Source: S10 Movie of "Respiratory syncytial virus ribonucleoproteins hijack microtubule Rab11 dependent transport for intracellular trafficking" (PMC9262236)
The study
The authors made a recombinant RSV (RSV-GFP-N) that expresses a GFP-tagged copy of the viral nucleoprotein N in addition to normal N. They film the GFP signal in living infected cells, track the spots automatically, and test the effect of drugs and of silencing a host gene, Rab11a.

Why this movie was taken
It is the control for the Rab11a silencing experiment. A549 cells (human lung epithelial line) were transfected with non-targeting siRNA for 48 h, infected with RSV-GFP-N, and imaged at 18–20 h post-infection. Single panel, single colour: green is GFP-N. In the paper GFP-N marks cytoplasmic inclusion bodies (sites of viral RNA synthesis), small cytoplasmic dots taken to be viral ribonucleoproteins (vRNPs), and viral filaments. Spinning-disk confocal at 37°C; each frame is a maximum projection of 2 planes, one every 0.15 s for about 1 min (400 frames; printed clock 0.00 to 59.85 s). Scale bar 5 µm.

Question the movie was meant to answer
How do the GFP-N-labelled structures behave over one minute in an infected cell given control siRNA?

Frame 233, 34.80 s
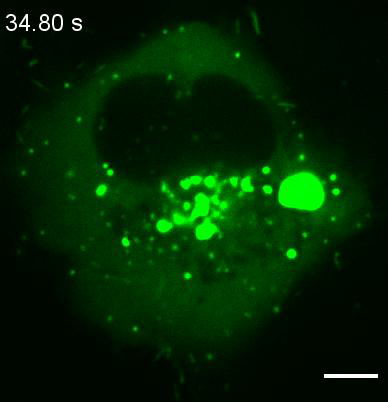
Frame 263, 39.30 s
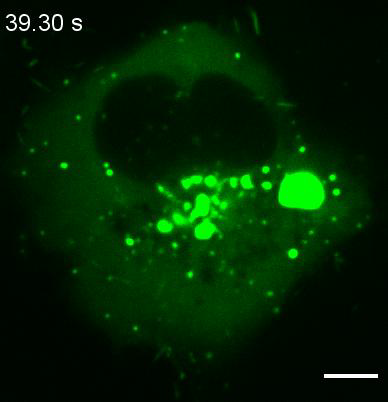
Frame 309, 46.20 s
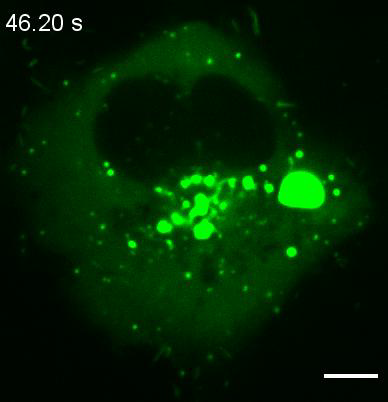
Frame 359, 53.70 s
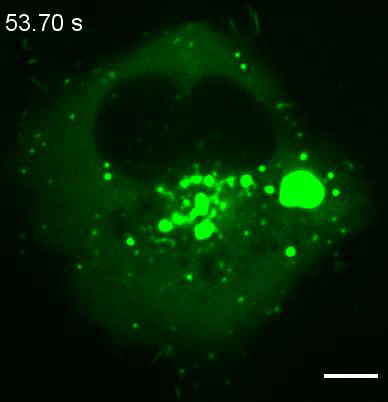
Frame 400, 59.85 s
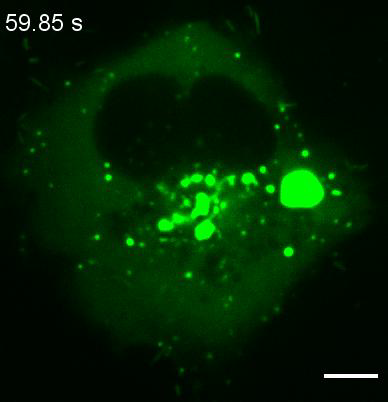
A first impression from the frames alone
A compact N body opens into a thin strand, which ends as a row of fragments. Seen: a compact or short rod-like body at about 43-48 s lengthens, becomes a thin wavy strand near 2 µm at 51-54 s, and is a faint line of fragments by 56-60 s. Surface tension alone would not lengthen a compact droplet. Inference: a bundle of vRNPs may be unspooled along a microtubule or tubule and separated into transportable units, a possible route from inclusion to single vRNPs.

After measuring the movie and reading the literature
A viral droplet is drawn into a strand
In one cell infected with respiratory syncytial virus, one small round droplet of viral nucleoprotein beside the main cluster is drawn out over about 10 seconds into a thin bent strand, which then becomes beaded and dims; no piece is seen to travel away, and what pulls it is unknown.

RSV copies its genome inside droplets rich in nucleoprotein N; how smaller N units leave them is poorly known. The first reader proposed that a compact body is unspooled along a microtubule into transportable pieces. The tests this needs, a tubulin or Rab11a label, an RNA label and a z-stack of this cell, do not exist in the data. The proposed cause is therefore untested.

What is seen is one event in one cell. A round body about 0.9 µm across can be followed back to the first frame apart from brief mislinks. From about 43 s it lengthens to 1.9 µm at frame 340 and up to 2.6 µm at 358, where a faint tip dot may add length. One end stays put while the other advances at about 0.12 µm/s along a bent path. Peak brightness falls by over a third. Whole-field drift, bleaching, clipping and repeated frames do not explain it, and five neighbouring bodies did not share its brightness rise.

Several measurements go against a simple reading. Signal is not conserved: it rises 46-60% in the first half of the stretch, then falls about 42% by the end. The same body dimmed and recovered earlier. Movement of this body in depth remains possible, as does tilt of a pre-existing rod (about 25%). The ending is a beaded dash with a faint piece, the left end draws back, and no piece travels off; separation into units is not shown.

A second droplet in this cell is drawn into a tailed spindle and rounds up within about 10 s, although it also touches another dot. This favours soft bodies under a passing pull, and shows stretching need not end in pieces.

The full sequence appears in 0 of 5 other movies. Bodies are rounder in the nocodazole cell (5% with aspect above 1.5, against 18% here and 22% in DMSO), but with one cell each this is no test, and automated hits occur in every movie searched. With Rab11a silenced, a body still sheds a bead.

The paper notes stretched fast particles and exit from inclusions, not this event. Influenza inclusions deform and divide, less so in nocodazole. Rabies inclusions eject RNPs even in nocodazole, which weighs against microtubules being needed for release. What is left as new is one slow, one-ended stretch of a small RSV inclusion: a lead, not a mechanism.

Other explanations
1) Tilt or entry into the imaged layer of a pre-existing rod or strand (about 25%). For: local signal rise of 46-60% and earlier dimming; the imaged volume in this study is only 0.7-2.3 µm thick. Against: round for about 40 s, smooth one-ended growth, bending.
2) End stage is loss of focus rather than fragmentation (about 45% for the end only). For: signal falls about 42% from frame 328 to 400, no piece leaves, the dash brightens again. Neighbours changed far less over this span, so any loss is specific to this strand.
3) Chance alignment or joining of unrelated dots (about 10-15%). For: weak dot at x about 150 near the left tip, frames 304-310. Against: continuous kymograph of the main strand.
4) N coating a vesicle or tubule that is itself stretched: cannot be separated with one colour.
5) Whole-field drift, bleaching, clipping, repeated frames: excluded.

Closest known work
Nearest: PMC6456594 (passages opened): influenza vRNP/Rab11 liquid inclusions deform easily, fuse and divide, round up afterwards; nocodazole greatly reduces this. Same: viral RNP condensate deformation and division. Left as new: RSV, and one slow one-ended stretch of a single small inclusion into a bent strand (n = 1).
PMC5498545 (passages opened): rabies Negri bodies are liquid and reversibly deform; RNPs are ejected from them and carried along microtubules. Differs and speaks against the route proposed here: ejection persists in nocodazole, only transport stops; no strand described in the passages read.
PMC9262236 (source, opened): stretched fast particles and exit from inclusions in RSV.
PMC10695400, PMC7512546, PMC10531356 (abstracts only): recycling endosomes and influenza inclusions; RSV inclusion bodies as phase-separated condensates.

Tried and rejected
Automated search for compact-to-elongated bodies: 6, 10, 4, 7 and 13 hits in S10, S6, S7, S11 and S8, so hits are not specific to this movie or to intact microtubules. It ranked this event first (ratio 3.25). The S6 top hit (3.21) is separate dots meeting; the S7 top hit is two dots pairing and fusing; one S8 hit lies in the dense Rab11a area. Other hits were not all viewed, so no rates are claimed. A thin strand in S8, frames 586-600, has no compact precursor and was not counted. First detector run gave no output. In the focus control several bodies changed signal or shape by contact with neighbours (for example 109,172 and 264,168) or were lost before frame 400; these were not used as stable neighbours.

